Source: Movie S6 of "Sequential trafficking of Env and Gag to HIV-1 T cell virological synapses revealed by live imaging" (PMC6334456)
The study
The authors put superfolder GFP into the HIV-1 envelope protein Env, in place of its V1V2 domain, and use live imaging to follow Env and the structural protein Gag in infected T cells meeting uninfected T cells. Contacts where virus can pass between cells are called virological synapses.

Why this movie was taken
It is a fast recording of a donor cell among possible target cells. Donors are Jurkat T cells co-transfected with fluorescent Gag and Env-isfGFP-ΔV1V2; targets are primary human CD4 T cells. Green should be Env and red Gag-iCherry; the caption says Gag-iGFP, but the red signal and main text suggest mCherry. Spinning disk confocal, 10 z steps, 1.6 s per frame, 5 min 48 s stated. Scale bar 10 µm. Single panel with a pause; the last frame has a greyscale transmitted-light-like background (phase contrast, by the methods) and dashed outlines labelled "multiple target cells".

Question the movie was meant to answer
Where are Gag and Env in a donor cell in contact with target cells, and does either distribution change over minutes?

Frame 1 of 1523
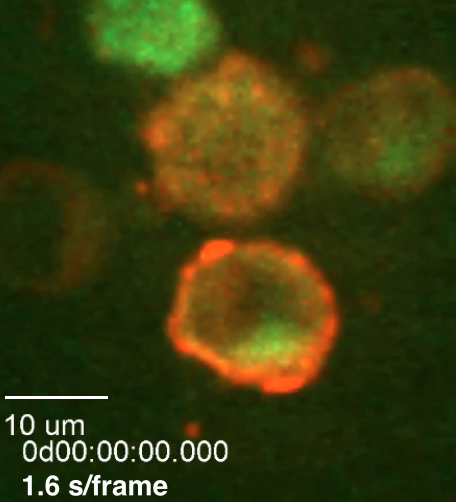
HIV-1 assembles here from two proteins that reach the T cell surface by separate routes. Gag is made in the cytosol, anchors to the inner leaflet of the plasma membrane and multimerises there into budding particles. Env is made in the ER and passes through the Golgi to the surface, where, in other work, its cytoplasmic tail drives rapid endocytosis, so little stays exposed. At a virological synapse, surface Env binds CD4 on the target and Gag gathers at the contact. The movie tests whether the two proteins are polarised in this way, and whether either moves over minutes.

The central donor is already well into Gag expression: Gag lines nearly its whole periphery and thickens into two dense patches on roughly opposite sides, which could be synaptic buttons or assembly sites formed without a partner. Env is mostly internal, pooled to one side of a dim region that is probably the nucleus, fitting a Golgi or recycling compartment. That pool faces one Gag patch but not the other; weak Env at the rim could be hidden beneath the strong Gag signal. Neighbouring cells express the two proteins in different ratios, as expected of co-transfection. The unlabelled targets are invisible, so contacts cannot yet be assigned.

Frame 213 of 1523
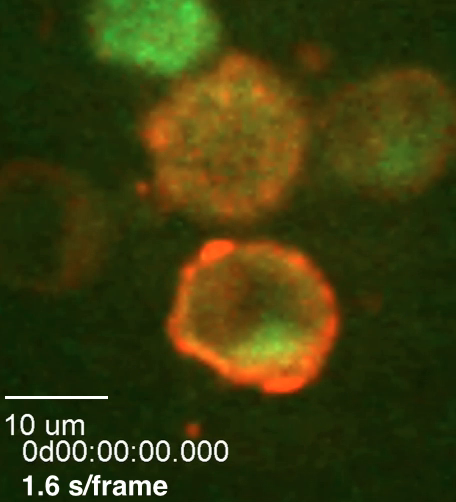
The donor is held at its starting moment: the clock still reads zero, so the unchanged Gag and Env say nothing yet about stability. What is new is the authors' outlines of five target cells, shown during this pause, which allow contacts to be assigned. Each of the two dense Gag patches abuts a target, so they are probably synaptic buttons, and my alternative of assembly without a partner is weakened. In other work, Env binding to CD4 promotes Gag accumulation at the contact, and one donor can engage several targets at once.

The other outlined targets lie beside or close to Gag-lined membrane with only modest thickening, so proximity alone does not predict a large button; these contacts may be younger, looser or at another depth. The internal Env pool sits nearest the lower button and away from the upper one, suggesting that Gag can concentrate at a contact without this pool facing it.

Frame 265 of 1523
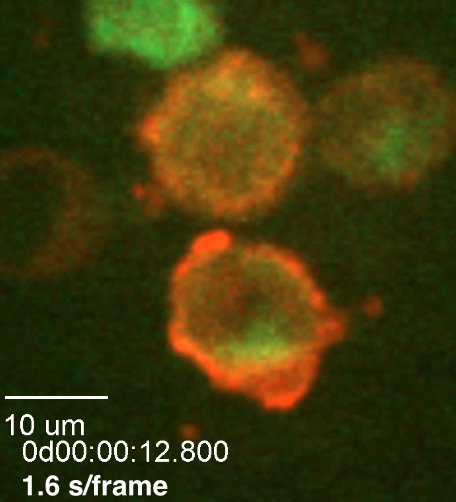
The donor is now reshaping its surface within seconds, carrying its Gag along rather than building new sites. Membrane at the lower button pushes out by one to two micrometres as a broad lobe, with the dense Gag staying as a cap at its tip and weaker Gag filling behind. A second, smaller Gag-bearing protrusion emerges on the flank, toward a faint outlying Gag spot that brightens. In other work a single Gag particle takes minutes to assemble, so existing Gag was probably carried by actin-driven protrusion or a pressure-driven bleb. Neighbouring cells also shift and change sharpness, so some of the change could be a moving focal plane.

The upper button persists, its small displacement resembling the neighbours' drift. The Env pool stays beside the probable nucleus and does not enter the lobe, so the gap to the lower button widens. This suggests that Env is held by an internal compartment, independently of the moving Gag cap.

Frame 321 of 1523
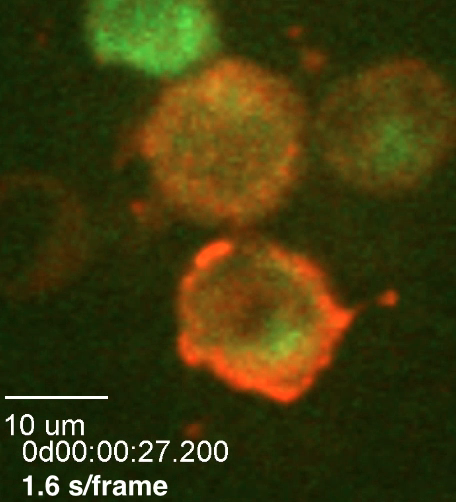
The donor pulls its flank into a taut-looking point within about 15 s while its lower lobe settles back. The blunt flank protrusion sharpens into a Gag-rich cone, joined by a thin strand to the outlying Gag spot. The spot shifts outward with the cone by over a micrometre, farther than nearby debris drifts, so the two are probably linked by a membrane tether such as a filopodium or retraction fibre. Whether the spot sits on a target, or Gag has been transferred, cannot be told here.

The lower lobe's neck fills in, and its Gag cap merges into a broader crescent, with no sign of rapid new assembly.

The Env pool becomes more compact and shifts toward the flank. The upper button and other rim landmarks shift in the same rotational sense, so the cell body may be rolling slightly, carrying its Env compartment along; a changing focal plane could contribute. Env still does not gather at either button, supporting its retention inside.

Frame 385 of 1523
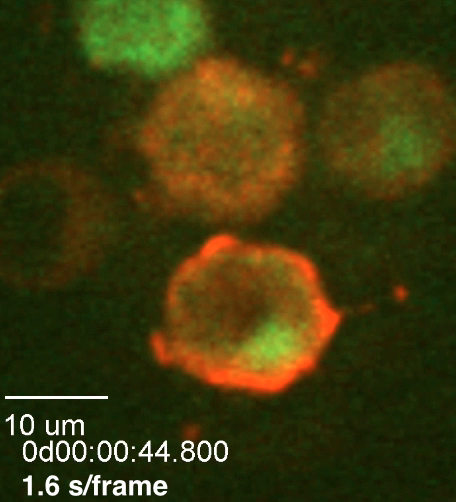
The donor now extends a second Gag-tipped lobe from its lower corner, much as the earlier lobe formed. A Gag patch already at that corner moves out nearly 3 µm, about 1 µm of it shared with the cell body. Most of the advance takes under 10 s, then it holds with only weak Gag behind the cap. That speed again fits existing Gag riding on membrane pushed by actin or pressure, rather than new assembly.

On the opposite flank the cone draws back with the body while its outlying Gag spot moves farther out. The thread between them stretches and fades to fragments, so the spot is no longer simply following the cone. It may be held by something else, possibly a target; whether the tether broke or left the focal plane is unclear.

The Env pool looks brighter and tighter, but neighbours blur simultaneously, so focus may contribute; seconds are too short for much new synthesis. It still sits inside, away from the new lobe, and the upper Gag button persists.

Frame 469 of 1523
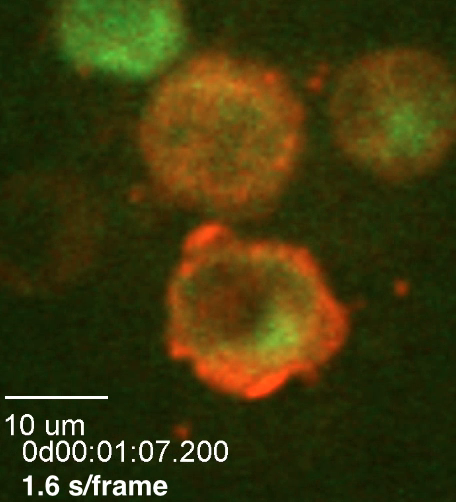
The donor's surface keeps cycling between protrusion and retraction, with Gag riding on it. The lower corner lobe is drawn back within about 6 s. Over the next few seconds the taut flank cone relaxes into a broad, rounded lobe with Gag at its edge and weaker signal behind, suggesting that tension gave way to pressure-driven blebbing or actin-driven spreading. The outlying Gag spot barely moves as the flank changes, which supports its being held elsewhere. A short strand still projects toward it, so whether the tether is intact remains unclear.

The upper button, steady until now, lifts outward by over 1 µm late in the interval, with paler Gag beneath its dense cap. It stays compact while moving, so this is probably an assembled patch carried on a protrusion, perhaps pulled by its target.

The Env pool stays beside the probable nucleus and enters neither lobe. Its late dimming may be focus, since a neighbour sharpens as the donor's rim softens.

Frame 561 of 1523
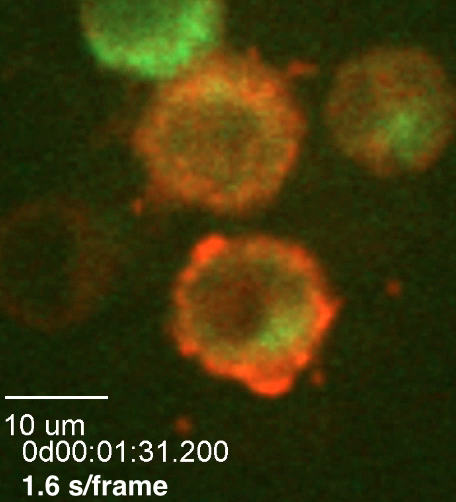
The donor is now retracting its protrusions and rounding up, probably as cortical actomyosin tension outweighs the pressure or actin that pushed them out. The flank lobe narrows back to a Gag-rich point within about 10 s. The upper button then settles onto the rim as a compact cap, and the broad lower crescent thins, leaving its button as a discrete knob. Both buttons thus outlast repeated shape changes, as expected of assembled Gag patches, perhaps held by target contact.

Beside the lower button, a small Gag-bearing projection becomes an isolated dot as the edge withdraws. It could be the tip of a retraction fibre with an unseen thread, or a shed fragment; transfer to a target is not shown. The older outlying spot shifts inward late, after the flank sharpens, so a tether may still pull on it.

The Env pool remains internal and favours neither button. Neighbours' rims sharpen together, so a focal shift may exaggerate the rounding.

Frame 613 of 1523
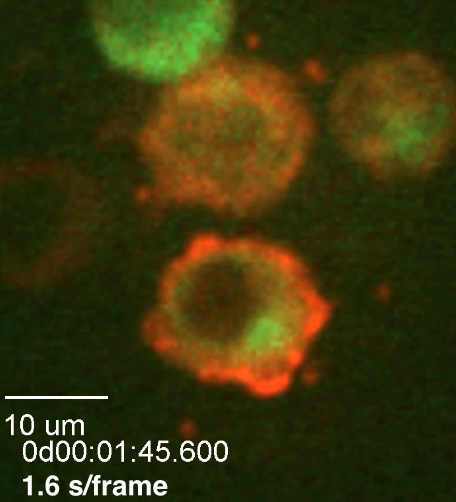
The donor ends its rounding by pushing out a new lobe from the flank opposite the Env pool, perhaps because cortical tension raised pressure and released it at a weak cortical site. The margin advances about 2 µm beyond the body's own shift, mostly within about 10 s. It carries an existing Gag patch outward with weaker Gag behind, again fitting transport on moving membrane rather than new assembly. Both buttons persist; the lower one barely moves as the body shifts, so it may be anchored to its target.

The outlying Gag spot and the dot beside the lower button move with the donor, while the upper neighbours move the other way. This favours unseen tethers, weakening my suggestion that the outlying spot is held elsewhere.

The Env pool becomes rounder and brighter, but the nuclear region darkens and sharpens too, so a changed optical section may explain this better than Env recruitment. Env remains internal, without visible redistribution to either button or the lobe.

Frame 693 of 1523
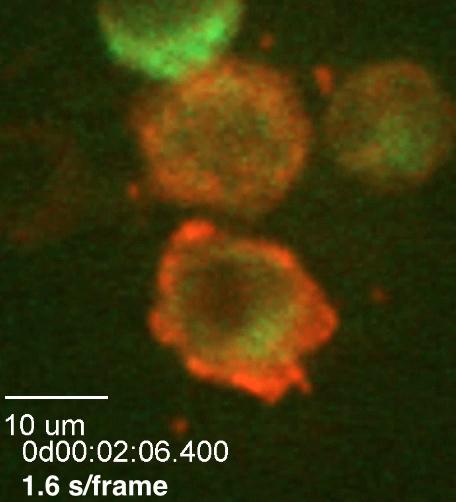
The donor begins another round of protrusion, and its Gag buttons again move as existing patches. The pointed flank beside the Env pool swells within about 10 s into a rounded lobe edged with Gag and filled with weaker signal, then largely holds, as it did in the earlier relaxation. Local pressure or actin growth could drive this. The upper button then lifts outward by about 1.5 µm, still compact, with paler Gag beneath.

Beside the lower button, a Gag-bearing spur extends from the rim and joins the nearby dot. This favours the dot being the tip of a retained membrane fibre rather than a shed fragment, though overlap or a late encounter could look similar. The lower button merges into a broader crescent without obvious Gag gain.

The Env pool dims and spreads, but a neighbour's Env dims too and the donor's nuclear boundary softens, so defocus is likelier than dispersal. Env does not appear at the moving buttons.

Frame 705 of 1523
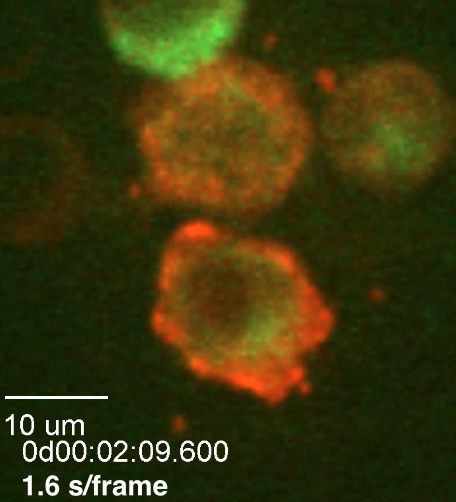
The donor barely changes over these 3.2 s, so Gag and Env keep their arrangement: Gag on the rim and at both buttons, Env in the internal pool beside the probable nucleus. The upper button stays lifted and compact, and the flank lobe holds with only a slight inward shift, so this round of protrusion has paused.

The clearest change is in the Gag-bearing spur beside the lower button, which goes from a continuous finger to a bead at the rim with a separate dot just beyond it. The dot stays in place as the link thins, which fits a thin membrane fibre whose Gag-bearing membrane is gathering into beads. A small tilt out of focus could also break up the spur, and neither scission nor transfer to a target is shown.

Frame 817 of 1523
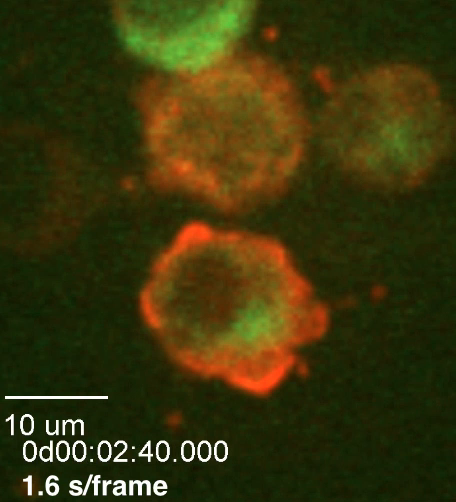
The donor tightens its flank, then pushes it out again in the last 5 s as a small, narrow-necked lobe with Gag along its edge and paler Gag inside. That speed and shape suggest a bleb, with cortical tension driving cytoplasm through a weak spot, though actin could also contribute.

Before the lobe forms, a faint Gag-bearing strand reappears between the flank and the outlying spot, which hardly moves. A thin tether therefore probably survived when the earlier thread faded, perhaps by leaving focus, but the strand does not show Gag transfer.

The lower Gag spur pulls away from its dot and broadens into a smooth cap on the lower bulge. The upper button stays compact and nearly fixed while the body shifts by about 1 µm, consistent with anchoring to its target.

The Env pool gradually becomes brighter and more compact beside the probable nucleus. Clustering of Env compartments could explain this, but the rim also sharpens, so focus may contribute. Env still does not gather visibly at either button.

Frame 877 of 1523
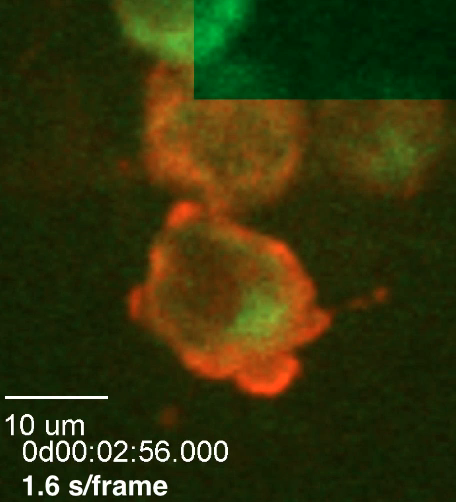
The donor enters another burst of protrusion, and existing Gag again moves with the membrane. The Gag patch on the flank opposite the Env pool is pushed outward over about 8 s, then the upper button lifts by 1 to 2 µm within a few seconds, leaving paler Gag beneath its compact cap. The lower button becomes the cap of a rounded, narrow-necked lobe, suggesting a bleb.

The labelled neighbour above pushes a weakly Gag-bearing projection down until it appears to meet the donor's rim just beside the lifted button. This cell expresses viral proteins, so the meeting is not evidence of a new target synapse, and the two could overlap at different depths.

The other flank narrows from lobe to cone as the strand to the outlying spot becomes clearer, strengthening the case for a surviving tether.

Env remains pooled beside the probable nucleus, without visible recruitment to either button; the rectangular patch over the neighbours is an image artefact, not Env.

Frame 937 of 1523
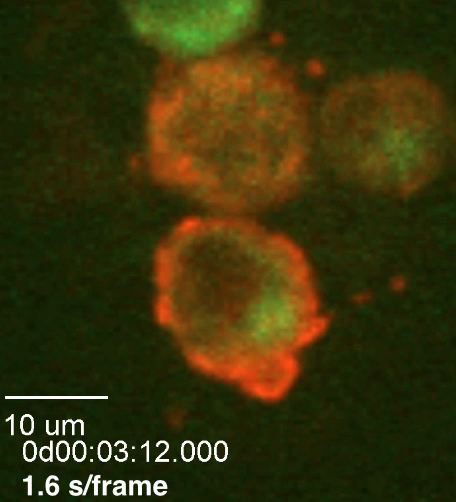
The donor retracts over most of its surface, probably as cortical actomyosin tension overcomes the last burst of protrusion. Within about 8 s the upper button drops from its lifted knob back onto the rim, and the patch opposite the Env pool is drawn in over a similar time. The upper button now looks like a thin Gag crescent, which more likely reflects flattening or a changed optical section than Gag loss in seconds. The lower lobe does not retract with them. It becomes angular and tapered, perhaps because its target still holds it.

The labelled neighbour's projection shortens and becomes blunt, opening a gap of 1 to 2 µm beside the button. Farther along the rim, faint Gag signal still bridges the two cells, so they have shifted where they meet rather than clearly parted. Touching membranes or overlap in depth would both look like this.

Beyond the narrowed flank cone, the strand breaks into an inner bead and the outlying spot, which moves nearly 2 µm outward. A stretching tether would explain this, though scission is not shown.

Env shifts about 1 µm with the cell body and stays in its internal pool.

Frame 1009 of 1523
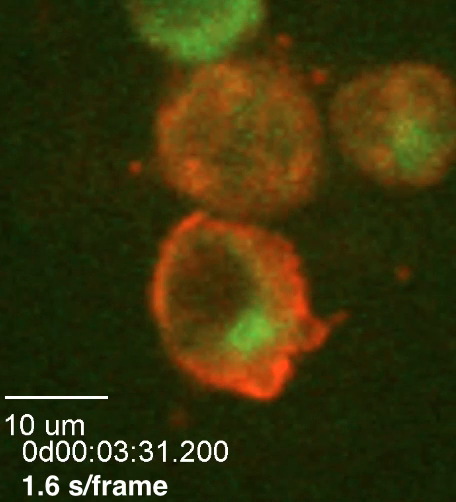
The donor first swells at the shoulder between its upper button and flank, close to the labelled neighbour. The margin advances about 1 µm within 3 s of 3:12, holds for some 10 s, then is drawn back by 3:31. Its Gag edge looks fainter and less sharp while extended, as expected if a low bleb or actin-driven swelling spreads existing Gag, although defocus could contribute.

As the shoulder withdraws, over the last 10 s, the diffuse Env pool tightens and brightens, ending about 2 to 3 µm from where it began, farther from the flank. The upper Gag tip shifts in the same rotational sense and the probable nucleus becomes a sharp oval, so the cell body may have rolled, perhaps with Env compartments clustering. A neighbour's Env also brightens, so focus probably exaggerates the gain. Env still does not visibly reach either button.

The flank cone swells into a small lobe, then sharpens toward the inner bead, which moves inward and joins it as a short strand. The outlying spot stays outside as its gap from the bead widens, as if the tether had thinned or parted between them.

The upper button thins into a pointed ridge, and the Gag patch opposite the Env pool evens into the rim. The lower button persists, angular and Gag-rich.

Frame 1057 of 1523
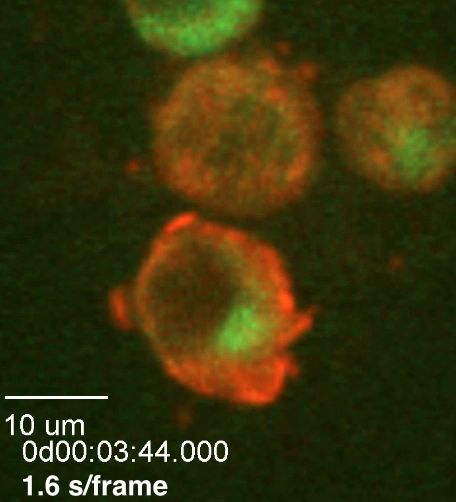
The donor shifts its cell body by about 1 to 1.5 µm, away from the outlying Gag spot, and at its leading edge pushes out a new narrow-necked knob within about 8 s. The knob reaches roughly 2 µm beyond the rim and carries dense Gag at its tip, so its speed and shape suggest a bleb or small actin-driven protrusion bearing existing Gag. A Gag-lined rim remains visible beneath it, however, so the knob may attach partly above or below this section.

On the opposite flank, the small lobe collapses into a thin, Gag-rich spike and draws inward, consistent with membrane and the inner tether being pulled in. The outlying spot remains separate.

The lower button hardly moves as the body shifts, again suggesting anchorage, and a small Gag-bearing projection appears beside it. The upper button remains a compact ridge and sharpens. The Env pool moves with the body and stays beside the probable nucleus, entering neither the knob nor the buttons.

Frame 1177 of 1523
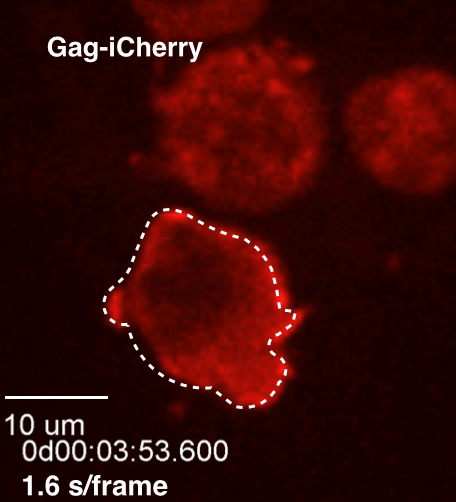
The donor drifts only about half a micrometre more over 9.6 s, and the outlying Gag spot keeps pace, so the two no longer separate. The lower bulge tightens into a rounded lobe with a notch on either side. Cortical contraction at the neck with pressure behind it would give this bleb-like shape. The upper ridge opens into a blunt, Gag-lined corner, and the flank spike stays extended as it shifts with the body. The clock then stops for the authors' outline and Gag-only view, so Env's disappearance is a display change, not loss.

Alone, Gag still lines most of the rim. It is densest at the upper corner and along the flank just above the spike, and less dense on the opposite knob. Diffuse Gag also fills the lower cytoplasm and the lobe but is largely absent from the dim oval, which supports that being the nucleus. Gag is thus not only at buttons: a cytosolic pool, or membrane above and below, lies where Env pools. The outline includes the knob, so the authors treat it as part of the donor, favouring attachment despite its dim base.

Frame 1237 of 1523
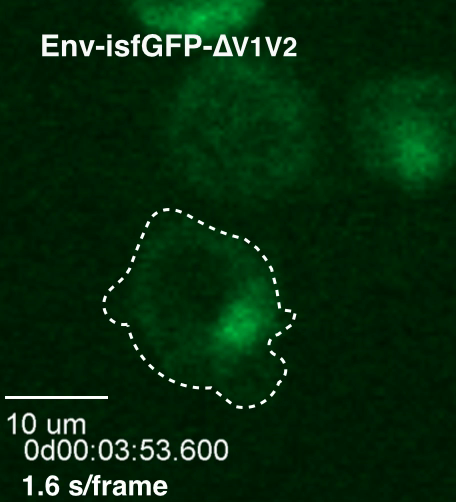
The donor is held at the same instant (the clock still reads 3:53.6), now showing Env alone, so Gag's disappearance is not biological. Env is concentrated in one compartment a few micrometres across, pressed against the side of the probable nucleus. This fits a Golgi or recycling compartment, where newly made and re-internalised Env would meet. A much fainter Env haze surrounds the nucleus, probably ER, where Env is made.

Env shows no enrichment at the upper corner, the opposite knob or the edge of the lower lobe, where Gag was bright. This weakens my early concern that strong Gag was hiding appreciable Env at the rim, though a few Env molecules per virus particle could fall below detection. The exception is the Gag-rich flank nearest the pool: Env's faint outer tail reaches it, falling off steadily without a separate peak, so a little rim Env there cannot be told from the pool's edge. Gag filled the lower lobe, but Env is barely detectable there, so most of that Gag is not in the Env compartment.

A labelled neighbour also pools Env to one side, while another with clear Gag has little Env, consistent with unequal co-transfection.

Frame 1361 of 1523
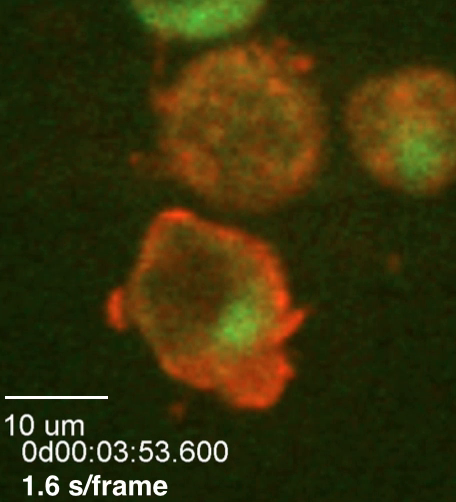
The donor is still held at the same instant, with the clock at 3:53.6, so the return of Gag alongside Env is a display change and no new biology can be read from it. The two together show how fully the proteins are separated at this point. Env's bright pool sits against the probable nucleus, with a Gag-lined rim about 2 µm beyond it on the nearest side. That nearby flank holds some of the densest Gag, only 5 to 6 µm from the pool's brightest point, whereas the equally dense upper corner and the dimmer knob lie about 12 µm away. Dense Gag therefore occurs both near and far from the Env pool, so the pool's position does not set where Gag concentrates.

Even the Gag-filled lower lobe, just next to the pool, has little Env, so closeness alone does not bring Env to Gag-rich membrane. This fits Gag reaching the membrane directly from the cytosol while most Env stays in Golgi or recycling compartments. The small amount needed at a contact could still be delivered below detection.

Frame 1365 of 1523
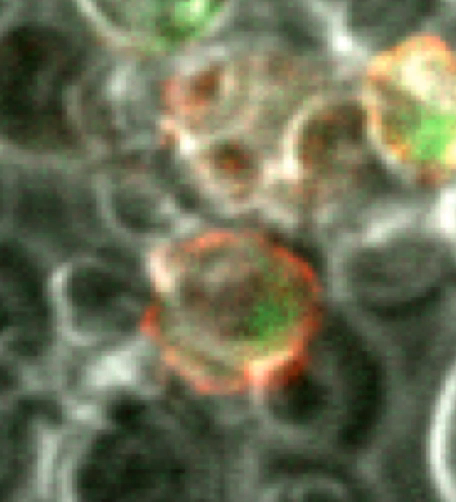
The donor is now seen among its tightly packed, unlabelled neighbours, because the transmitted-light overlay reveals cells that were invisible before. The clock is absent and the donor is rounder, without its large lower lobe. This is probably a different time or optical section, so I would not read it as rapid retraction.

Gag still lines most of the rim. The densest patch lies where the donor abuts a dark, rounded cell below, which supports a Gag-rich contact with a probable target. A smaller Gag projection sits beside another unlabelled cell on the flank. Other cells press close to membrane with only thin Gag, so proximity alone still does not predict a button.

Env remains pooled internally, on the side of the dense patch: its brightest part lies about 3 to 4 µm inside that patch but about 11 µm from the flank projection. The pool thus faces one Gag-rich contact and not the other, while still looking held in a Golgi or recycling compartment. Pale areas at bright edges come partly from the overlaid transmitted light and do not show Env joining Gag.

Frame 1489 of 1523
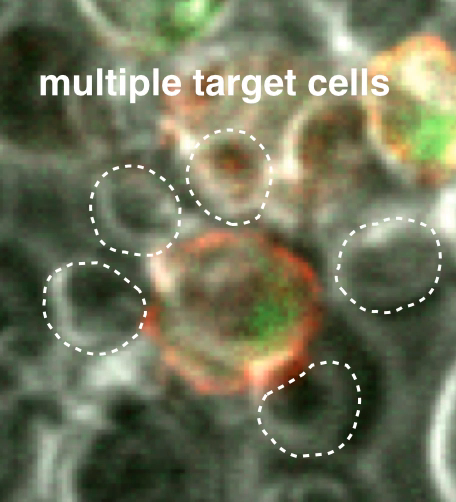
The donor is unchanged, because this is a held image: Gag and Env stay exactly where they were while the authors outline five target cells. The number matches the start, but the arrangement does not. The target on the flank nearest the Env pool was outlined against the donor at clock zero; it now lies about 9 µm farther up, across a visible gap, and the lower target is also displaced by several micrometres. The targets have therefore probably moved around the donor, and that flank contact was not lasting.

The outlined cells are 8 to 10 µm across, little more than half the donor's width, as expected of primary T cells beside a Jurkat cell. The lower target lies directly against the densest Gag, which strengthens the case for a synaptic button there; its flattened edge is the authors' drawing, much the same shape as at the start, so it is weak evidence of close adhesion. A target on the opposite flank touches the smaller Gag projection.

The uppermost outlined target has Gag signal within it. Captured virus is possible, but overlap with the labelled neighbour is just as plausible, and transfer is not shown. Env remains pooled inside the donor, without visible enrichment at any outlined contact.

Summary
HIV-1 must bring together Gag, which assembles on the inner plasma membrane, and Env, which arrives through the secretory pathway. At 0:00 the donor already has Gag around its rim, with two dense buttons beside outlined targets, and Env in a pool against the probable nucleus. From about 0:13 the donor's surface repeatedly protrudes and retracts within seconds. Existing Gag rides on these lobes, which fits membrane transport by blebbing or actin better than new assembly, since a single particle takes minutes to assemble in other cells (PMC2766258). The buttons survive rounding at about 1:30, and the lower one is a lobe cap at 2:40. At about 2:56 a labelled neighbour's projection meets the donor's rim, and faint signal still bridges the cells at 3:12. The upper button later thins to a ridge, and by 3:44 another dense Gag patch has moved out on a knob. Env tightens and moves 2–3 µm before about 3:31, perhaps as the cell body rolls, but stays inside. The clock stops at 3:53.6 for separate Gag and Env views. The transmitted-light overlay, undated, shows Gag and Env similarly separated among packed cells, with the targets in different places from those outlined at the start.

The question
The movie answers partly. Gag lines the donor's membrane and is dense at some target contacts, although not every nearby target has a button (frames 1, 213, 1489). Dense Gag is not confined to the buttons: at 3:53.6 the flank nearest the Env pool is as rich as the upper corner, with no target shown there at that moment (frame 1177). Env remains mainly in a compartment beside the nucleus, with no visible enrichment at contacts (frames 1, 817, 1057; Env alone, 1237). Over nearly four minutes Gag patches move and change shape with the membrane, while the overall separation persists. Sparse surface Env could fall below detection, and on the flank nearest the pool it could not be told from the pool's edge. Targets are visible only in the overlay, and focus changes limit intensity comparisons. The clock seen here ends before the stated 5 min 48 s, and neither viral transfer nor the cause of Gag accumulation is shown.

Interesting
1. Dense Gag caps ride on membrane that protrudes within seconds (0:13, 1:07, 3:44). Protrusion could reposition assembled virus or press it against targets. A Gag-rich protrusion need not be a synapse, however: in the same study's Movie S3, Gag gathers at a moving leading edge without detectable Env. I am fairly sure of the movement, but not its cause or function. Faster volumetric imaging with F-actin and membrane markers, plus myosin or Arp2/3 inhibition, would test it.

2. A Gag-bearing strand links the donor's flank, intermittently, to an outlying spot (about 0:28, 2:40, 2:56). A filopodium or retraction fibre could carry Gag toward distant cells. A tether is likely; transfer is a guess. Membrane dye, labelled targets and correlative electron microscopy could show continuity and destination.

3. The Env pool lies nearer the lower button than the upper in most views, and in the overlay it is 3–4 µm from the densest Gag contact but about 11 µm from another. The donor's Golgi and centrosome might be biased toward one of several targets; in fixed primary T cells the centrosome faced the target in about 60% of virological synapses, against 24% of contacts without one (PMC3164651). Confidence is low from one cell; chance or rolling could explain it. Golgi and centrosome markers across many donors, with and without CD4-blocking antibody, would test it.

